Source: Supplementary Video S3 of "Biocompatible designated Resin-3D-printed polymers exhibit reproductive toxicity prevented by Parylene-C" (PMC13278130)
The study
The authors culture CD-1 mouse oocytes in well inserts 3D-printed from commercial resins, with or without a 5 µm Parylene-C coating, and examine oocyte maturation and later embryo development.

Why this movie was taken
It is part of the in vitro fertilization test. Oocytes matured for 16 h with Parylene-C-coated BioMed Flex 80A (an elastomeric resin) were inseminated for 6 h. Fertilized eggs, identified by two pronuclei, were placed in KSOM medium under oil and imaged in an EmbryoScope+ timelapse incubator. Transmitted light, no fluorescent marker. The view is a 4 × 4 grid, Wells 1 to 16, one egg per well. The printed clock runs from 6.6 h to about 123 h (about 278 distinct frames, roughly 25 min apart). No scale bar.

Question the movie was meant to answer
How does each fertilized egg develop over about five days, to what stage, and when?

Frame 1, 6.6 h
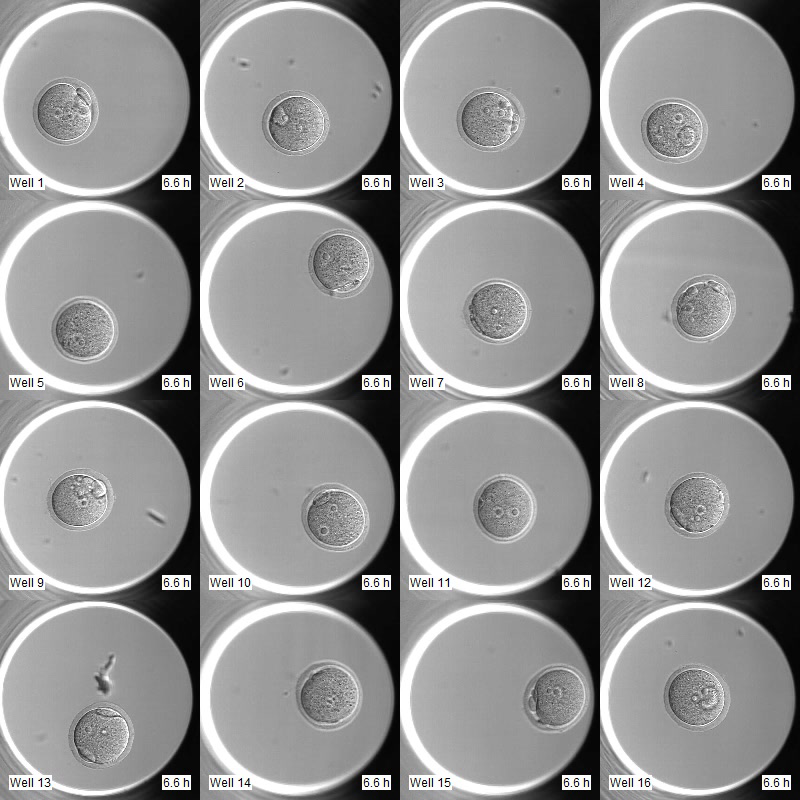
Each well holds a mouse zygote, a single cell inside the zona pellucida, the glycoprotein coat that will confine the embryo until hatching. All sixteen are still uncleaved. In Wells 3, 7, 10, 11, 12, 13 and 15 the cytoplasm holds two small round bodies, most plainly in 10 and 11, consistent with the maternal and paternal pronuclei or the large nucleolar precursors inside them. Where fewer are clear, one probably lies out of focus, since every egg was selected for having two pronuclei. Small cell-like bodies beneath the zona, clearest in Wells 1, 13 and 15, are probably polar bodies, the chromosome sets discarded in meiosis.

The clock presumably counts from insemination, so these zygotes should be in G1 or entering S phase, replicating each genome separately before the first mitosis.

In mice, RNAs and proteins stored by the oocyte support the first cleavage, and major activation of the embryonic genome follows at the two-cell stage. Embryos normally then compact around the eight-cell stage and form a blastocyst by about days 4 to 5. The experiment therefore asks whether maturation beside coated resin left the egg's cytoplasm and chromosomes competent. Damage from leached chemicals could surface later as arrest, fragmentation or delay. Without a condition label or a control here, one movie cannot settle that.

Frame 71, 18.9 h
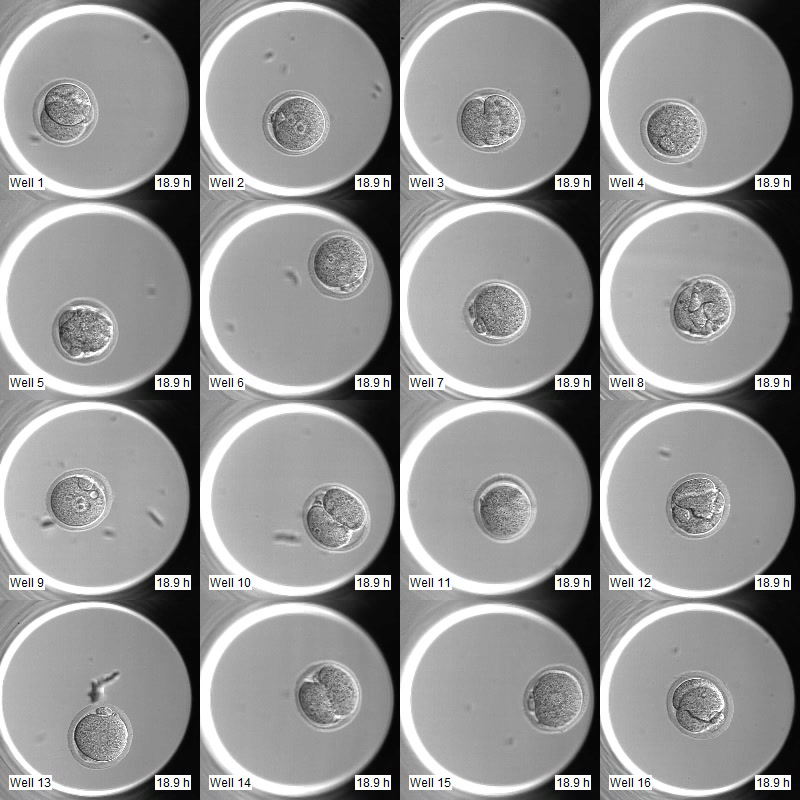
The zygotes are completing their first cell cycle, out of step with one another. Through about 14.8 h they stay single-celled, consistent with pronuclei enlarging and replicating their DNA. Well 10 shows the next steps most clearly: its pronuclei are still visible at 14.8 h, gone by 16.7 h as the nuclear envelopes break down for mitosis, and two blastomeres fill the zona by 18.9 h. Wells 1, 14 and 16 also look two-celled.

Wells 11, 13 and 15 are uncleaved with no clear pronuclei, so they are probably in mitosis, although focus could hide nuclei. Wells 2 and 9 still hold a distinct central nuclear body, so they are probably in late interphase.

Wells 3, 5, 8 and 12 have ruffled or irregularly furrowed surfaces. An actomyosin ring normally splits the zygote along one plane, so these may be caught mid-cytokinesis or be fragmenting; whether they resolve into two even cells will tell. A first cleavage at this age is normal for mouse and still relies largely on stored maternal products.

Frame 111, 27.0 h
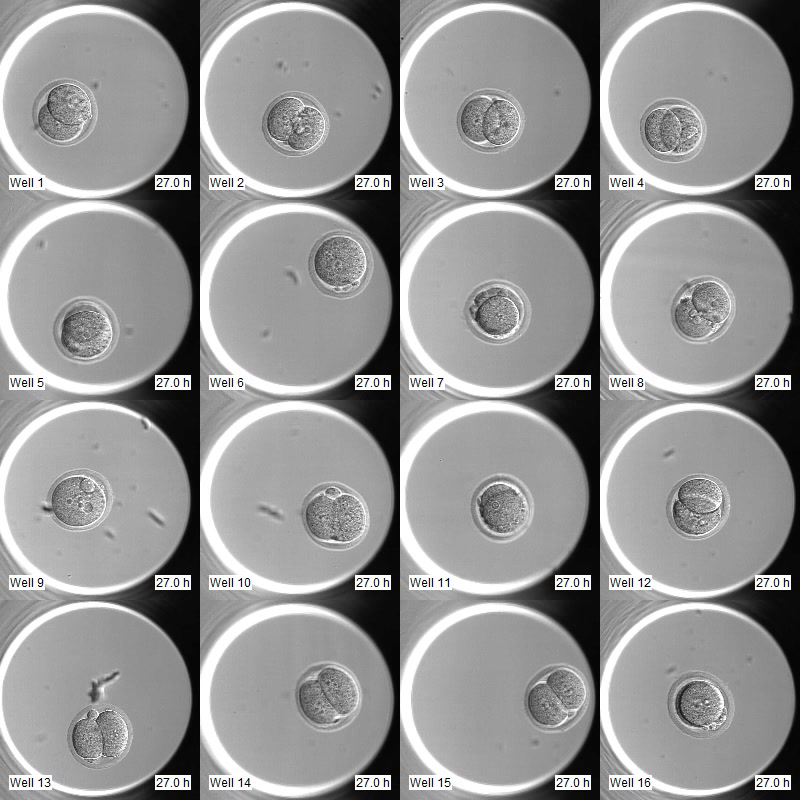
Most of these embryos have now finished the first mitosis and settled into two-cell interphase. Ten (Wells 1 to 4, 8, 10, 12 to 15) show two clear blastomeres, with Well 2 the latest, dividing between 24 and 25.3 h. The irregular furrows in Wells 3 and 12 resolved into smooth, fairly even cells, so they mainly reflected cytokinesis. Well 15 repeats this, crumpled at 20.1 h and smooth by about 22.4 h, probably as cortical actomyosin tension relaxes. Well 8 also makes two large cells, but small bodies stay along its cleavage plane, so some cytoplasm probably fragmented.

Wells 5, 7, 11 and 16 present one smaller round profile after a furrowed phase. Their sister blastomeres are probably stacked along the viewing axis, since a two-celled embryo like Well 16 is unlikely to have fused. Well 7 also carries several small fragments.

Well 6 appears to pass through mitosis without dividing. Its nuclear bodies are gone between about 19.3 and 22 h, its outline briefly loses its roundness near 22 h, and new bodies then form inside one undivided cell. Failed cytokinesis would leave it with a doubled genome or several nuclei. Well 9 is also uncleaved but keeps its nuclear bodies, suggesting delay or arrest before mitotic entry.

No embryo has clearly divided again. Mouse two-cell embryos normally pause in a long G2, during which major genome activation occurs; the movie cannot show transcription directly.

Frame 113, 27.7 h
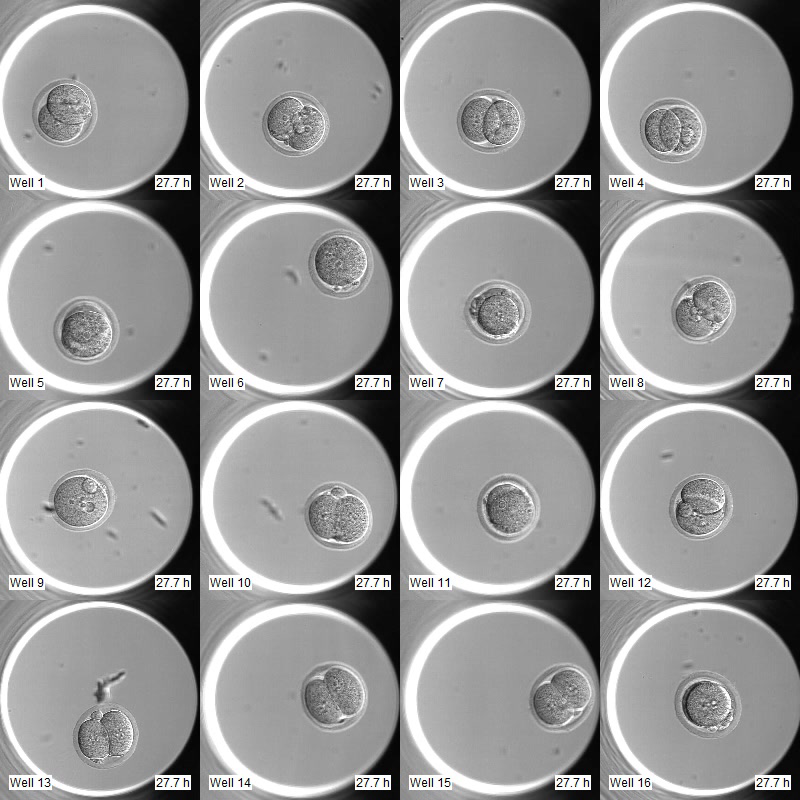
The two-cell embryos are holding in interphase. Over these 42 minutes no blastomere starts a new furrow, and Wells 6 and 9 still have not cleaved. Small round bodies persist inside blastomeres, most clearly in Wells 13, 15 and 16. They are probably nucleolar precursor bodies, which would mean the nuclei are intact and the cells have not entered mitosis. A pause this short is expected, because mouse two-cell embryos normally spend most of a day in this cycle, largely in G2.

Well 9 also keeps its distinct nuclear bodies, so its cell still appears to be in interphase, now hours behind its cleaved neighbours. Well 6 fills its zona as one large cell holding at least two separate ring-like bodies. They are probably nuclei or nucleoli re-formed after a mitosis without cytokinesis, which would put this cell in a second interphase rather than a prolonged first one.

In Well 12 a small rounded body becomes clearer beside the cleavage plane. It is probably a polar body brought into view by slight rotation of the embryo within the zona, rather than a third blastomere, since both large cells keep their size.

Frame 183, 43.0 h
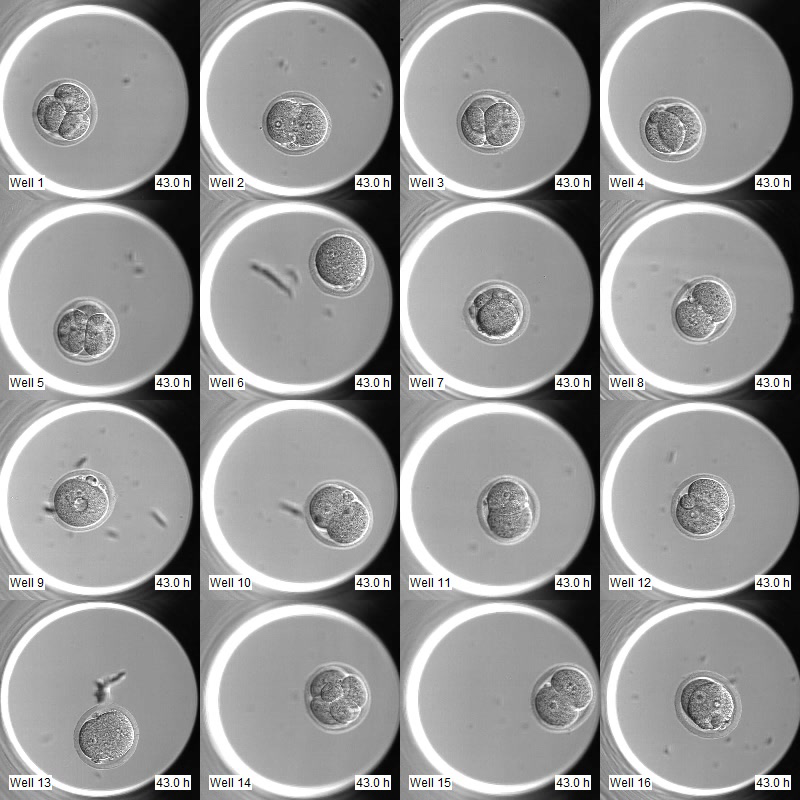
The first embryos complete their second cleavage after a long two-cell interphase. Wells 1 and 5 divide between about 38.5 and 40.6 h, and Well 14 follows by 43.0 h; in Well 1 two of the four cells overlap. All three were among the earliest to reach two cells, so their lead persists through a second cycle of roughly 21 to 24 h. Well 3 is dividing at 43.0 h, one blastomere already split and the other not. In mice this division normally requires embryonic transcription, so these embryos have probably activated their genomes sufficiently.

Wells 2, 8, 10, 11, 12 and 15 remain two-celled, with nuclear bodies distinct in 2 and 15, indicating interphase. They could be late or entering two-cell arrest. Overlap leaves the counts in Wells 4, 7 and 16 uncertain.

Well 11 now reveals both blastomeres side-on, supporting the earlier stacking interpretation. Well 13's cleavage boundary fades by about 38 h, but notches remain on either side and the polar bodies hold their places. Tightly pressed blastomeres or partial fusion fit this better than rotation.

Wells 6 and 9 are still uncleaved. Well 9 keeps nuclear bodies, making arrest before mitosis more likely, and a round inclusion beside them grows from roughly a fifth to a quarter of the cell's width, perhaps a vacuole or a swollen pronucleus.

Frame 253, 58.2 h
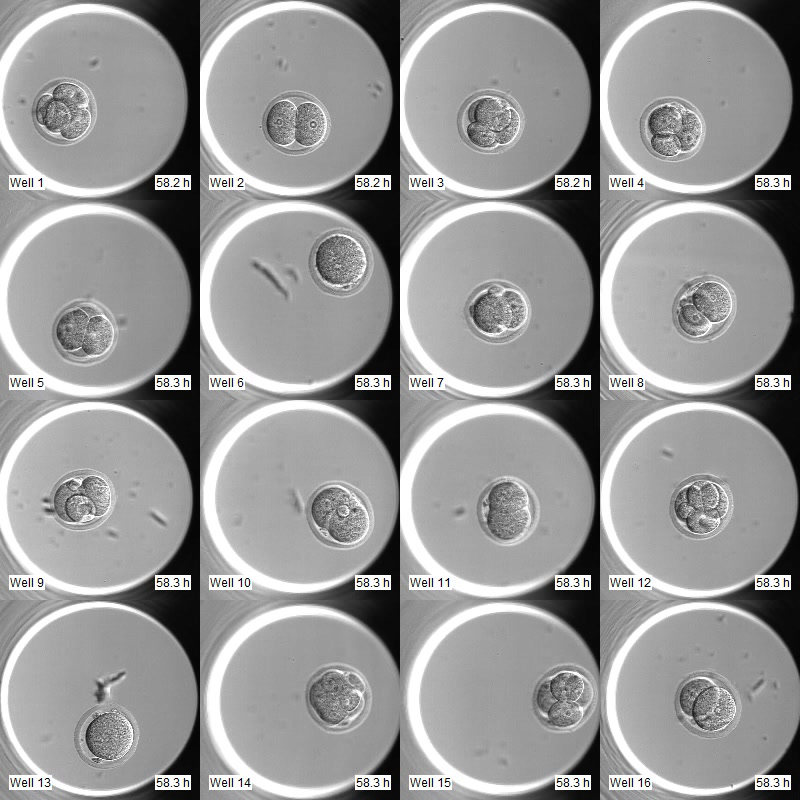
The embryos are splitting into those that keep cycling and those stalled at the first cleavage stages. Well 3 is four-celled by about 44 h and Well 12 by 46 h, Well 15 follows between about 52.5 and 54 h, and Well 4 reaches three or four cells after a division near 57 h. Wells 1 and 14 remain the most advanced: Well 1 is moving beyond four blastomeres, and Well 14's boundaries blur at 58.3 h. This may be early compaction, in which E-cadherin contacts flatten cells together, but mitosis or focus could also explain it.

Well 8 divides only one of its two blastomeres, at about 52 h, and then holds three cells. Wells 2, 7, 10, 11 and 16 still look two-celled, with nuclei suggested in several, consistent with delay or two-cell arrest.

Well 9 corrects the earlier leaning toward arrest: it stays single-celled through 50.6 h, then shows two or three unequal cells by 53.2 h. A multipolar spindle or fragmentation is possible.

Well 13's two blastomeres fuse. A sharp boundary still separates them at about 48.5 h; it then withdraws from one edge, is gone by 49.5 h, and the cell rounds into one sphere by about 50 h. The polar bodies keep their places throughout, so rotation does not explain it. The result should be a binucleate or tetraploid cell, whether membranes fused anew or an incomplete cleavage reopened.

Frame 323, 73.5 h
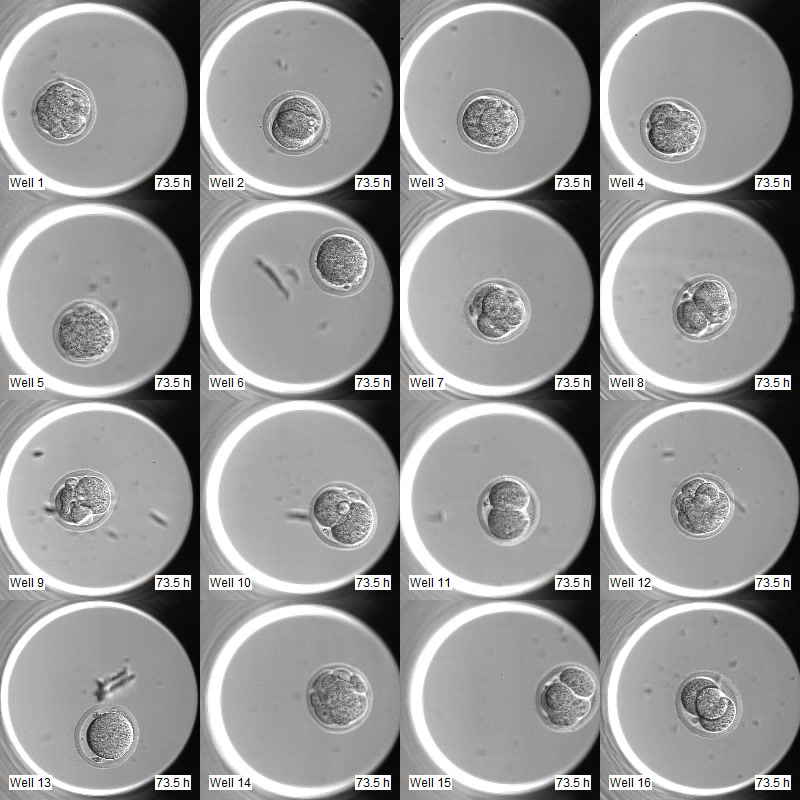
The leading embryos are compacting into morulae, turning separate blastomeres into a cohesive tissue. Wells 1, 3 and 5 pass through the third cleavage at about 58 to 60 h. Wells 3 and 5 then smooth into rounded masses by about 68.5 h, Well 12 by 70.9 h, and Well 1, still somewhat lobed, by 73.5 h; Well 4 has begun flattening its cell contacts. In mouse, E-cadherin adhesion and actomyosin tension at the outer surface drive this change, alongside the polarity that later separates trophectoderm from inner cells. No cavity is visible yet.

Well 14's blurring at 58.3 h was not lasting compaction: distinct blastomeres bulge again at 63.3 to 65.9 h before it smooths, then shows small bulging cells at 73.5 h. Well 12 also becomes lobed again, so some cells may be rounding for mitosis.

Well 7 was late, not arrested: its large front blastomere divides at about 63 h and further divisions follow. Well 16 divides one blastomere at about 60 h and, like Well 8, then holds three large cells. Wells 2, 10 and 11 remain two-celled, now probably arrested, and Well 2's surface ripples from about 69 h. Well 15 still has large, loosely joined cells. Well 9 breaks into irregular pieces from about 65 h, while Wells 6 and 13 remain single spheres.

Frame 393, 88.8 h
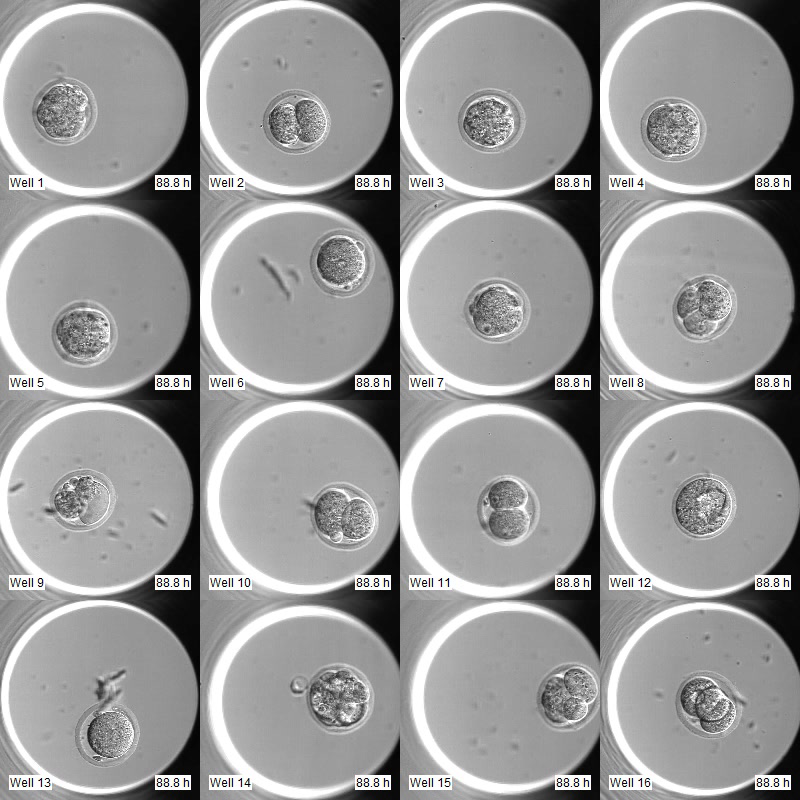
The lead embryo is now forming a blastocyst, as its outer cells become a sealed, fluid-pumping epithelium. In Well 14 a small round cavity appears at one edge by 76.1 h and enlarges by 78.5 h, then shrinks and refills. The embryo nearly fills its zona at 86.2 h and partly shrinks by 88.8 h. In mouse, trophectoderm Na⁺/K⁺-ATPase draws water in and tight junctions hold it [PMC3162003], so the shrinkage is probably a transient leak. A protrusion emerges outside the zona at about 85.5 h and becomes a rounded vesicle by 88.8 h, perhaps trophectoderm squeezed through a small zona breach; true hatching is not yet shown.

Well 12 opens an irregular clear central region by 88.8 h, probably its own blastocoel starting. Wells 1, 3, 4 and 5 remain compact without a clear cavity, and Well 7 compacts from loose cells into a smooth mass.

Well 2 stays two-celled with 10 and 11, and from about 77 h one of its blastomeres turns granular and blebbed while its sister stays smooth, so that cell is probably dying. Wells 8 and 16 hold only a few large cells. Well 15 keeps two large cells beside a cluster of smaller ones, so only part of it is still dividing. Well 9 becomes granular with a pale, swollen compartment, suggesting degeneration. Wells 6 and 13 remain single spheres.

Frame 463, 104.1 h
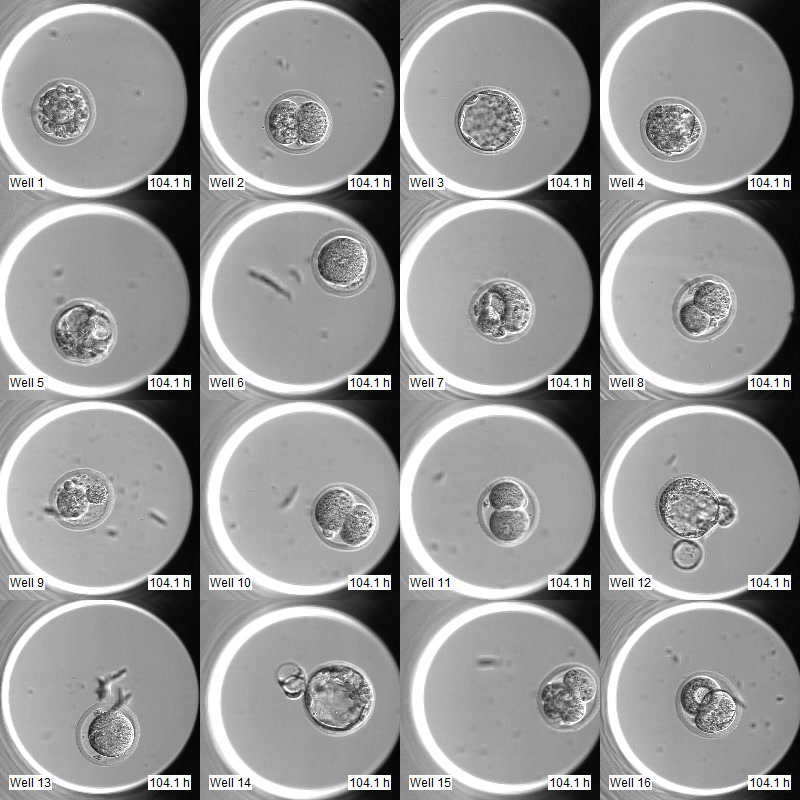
Trophectoderm pumping now drives several embryos through blastocyst expansion, with repeated collapse and refilling. Well 14 swells by 93.8 h, shrinks at 96.4 h and is large again by 99 h; Well 12 cavitates clearly by 91.4 h, contracts through 96.4 to 99.1 h, then refills by 104.1 h. Such recovery fits a leaking or contracting epithelium that reseals and keeps pumping, rather than cell death.

Both embryos bear rounded vesicles outside the zona. Well 12 has two by 91.4 h. One dwindles and is gone by about 95.6 h, so it probably drained back into the embryo; the other stays round while the embryo shrinks, so it has probably pinched off. Another bulge appears by 104.1 h. Pressure probably forces trophectoderm through small zona holes, perhaps sperm-entry breaches, through which mouse embryos can leak and begin hatching [PMC5911372]. Neither embryo has hatched.

Well 3 follows quickly, opening a cavity at about 99 h that fills most of the embryo by 102.6 h. Wells 4 and 5 develop clear spaces by about that time, and Well 7 is opening one. Well 1 loses its cohesion instead: small cells separate from its surface from about 90 h, and the whole mass is loose and granular by about 100 h. This long decline fits degeneration better than mitotic rounding.

Wells 2, 10 and 11 remain two-celled, one cell of Well 2 granular. Well 9 loses its pale compartment, suggesting lysis.

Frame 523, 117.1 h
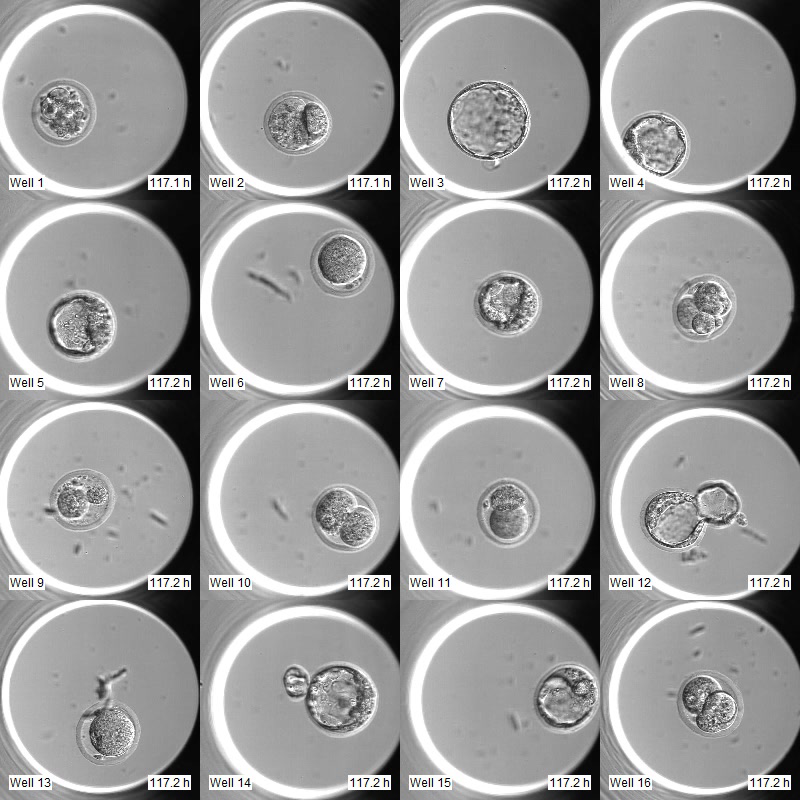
Blastocyst pressure is now opening the zona: Well 12 is hatching. Its detached vesicle flattens by 106.3 h and is debris by 108.4 h while the embryo keeps its cavity, supporting the idea that it had pinched off. The second bulge instead grows into a large, fluid-filled lobe by 117.2 h, joined to the embryo through a narrow neck. Trophectoderm is probably being pushed through a small zona hole; in mouse, proteases may also weaken the coat.

Well 3 swells steadily, stretching its zona thin and widening by about 30% from its compact size, and a small protrusion appears from about 112 h. Wells 4, 5 and 7 now have clear blastocoels, with cells massed to one side in Well 5, probably including the inner cell mass. Well 7 contracts near 112 h and Well 5 near 114 h, and both begin to refill, so their epithelia reseal too. Well 14 stays unhatched.

Well 15 opens a cavity among its smaller cells at about 108 h, loses most of it by 109.5 h, and refills until it nearly spans the zona by 117.2 h. Collapse and refilling favour true cavitation over one swollen cell. Well 1 has no cavity. Well 2's granular blastomere swells after about 112 h and presses its sister into a crescent, while one cell of Well 11 abruptly turns granular at about 111 h; both suggest degeneration.

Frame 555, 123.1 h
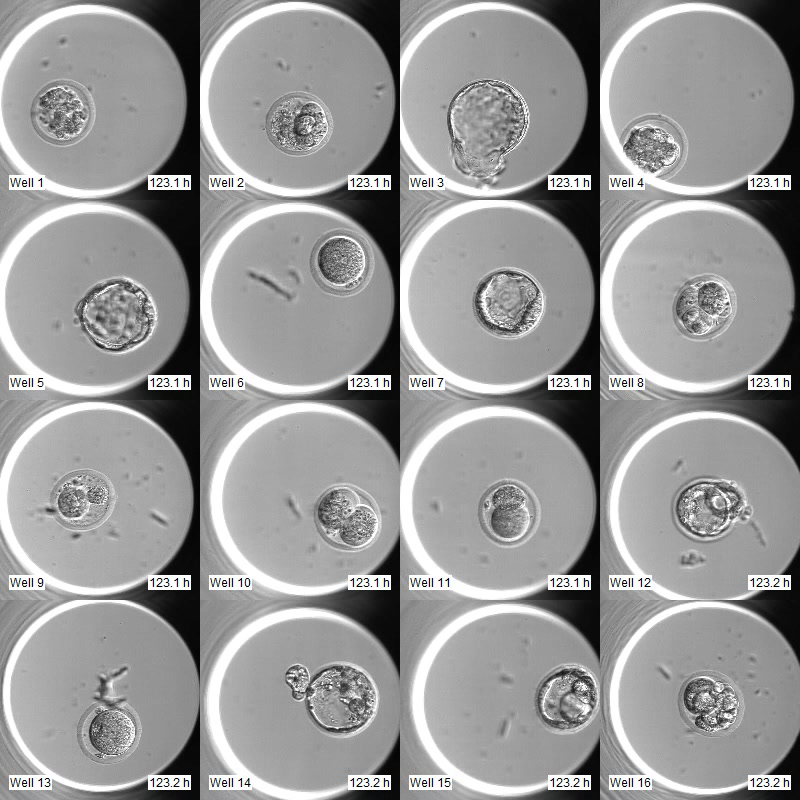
Blastocyst pressure carries Well 3 into hatching, with a slow build-up followed by an abrupt release. It contracts slightly at about 117.5 h and refills; its small protrusion persists through 122.3 h, and only at about 123 h does a broad lobe push out, as expected if the stretched zona tears. Well 5 refills gradually to nearly 1.2 times its early width, including the zona, and shifts position at about 121.4 h without a sudden jump in size. Its zona is no longer distinct, so it is probably stretched thin. Well 12's outer lobe gradually swings over the embryo, probably by rotation rather than retraction; the ring inside may be the neck seen end-on.

Well 14 contracts around 120 h and refills by 122.3 h, and Well 7 contracts and re-expands, showing that pumping continues. Well 4 collapses by 120.3 h without recovering, so leakage or failing trophectoderm are both possible.

Well 15 holds its cavity, with a clear round body inside from about 119 h that may be a swollen cell. Well 16's blastomeres break into many small bodies from about 119 to 123 h, more like fragmentation than cleavage.

By the end, six embryos have formed clear blastocysts (3, 4, 5, 7, 12, 14), with Well 15 a probable seventh. Well 1 is a loose, granular mass, Well 8 holds a few large cells, and 2, 6, 9, 10, 11 and 13 failed early. Without a control, the movie cannot assign these failures to the resin.

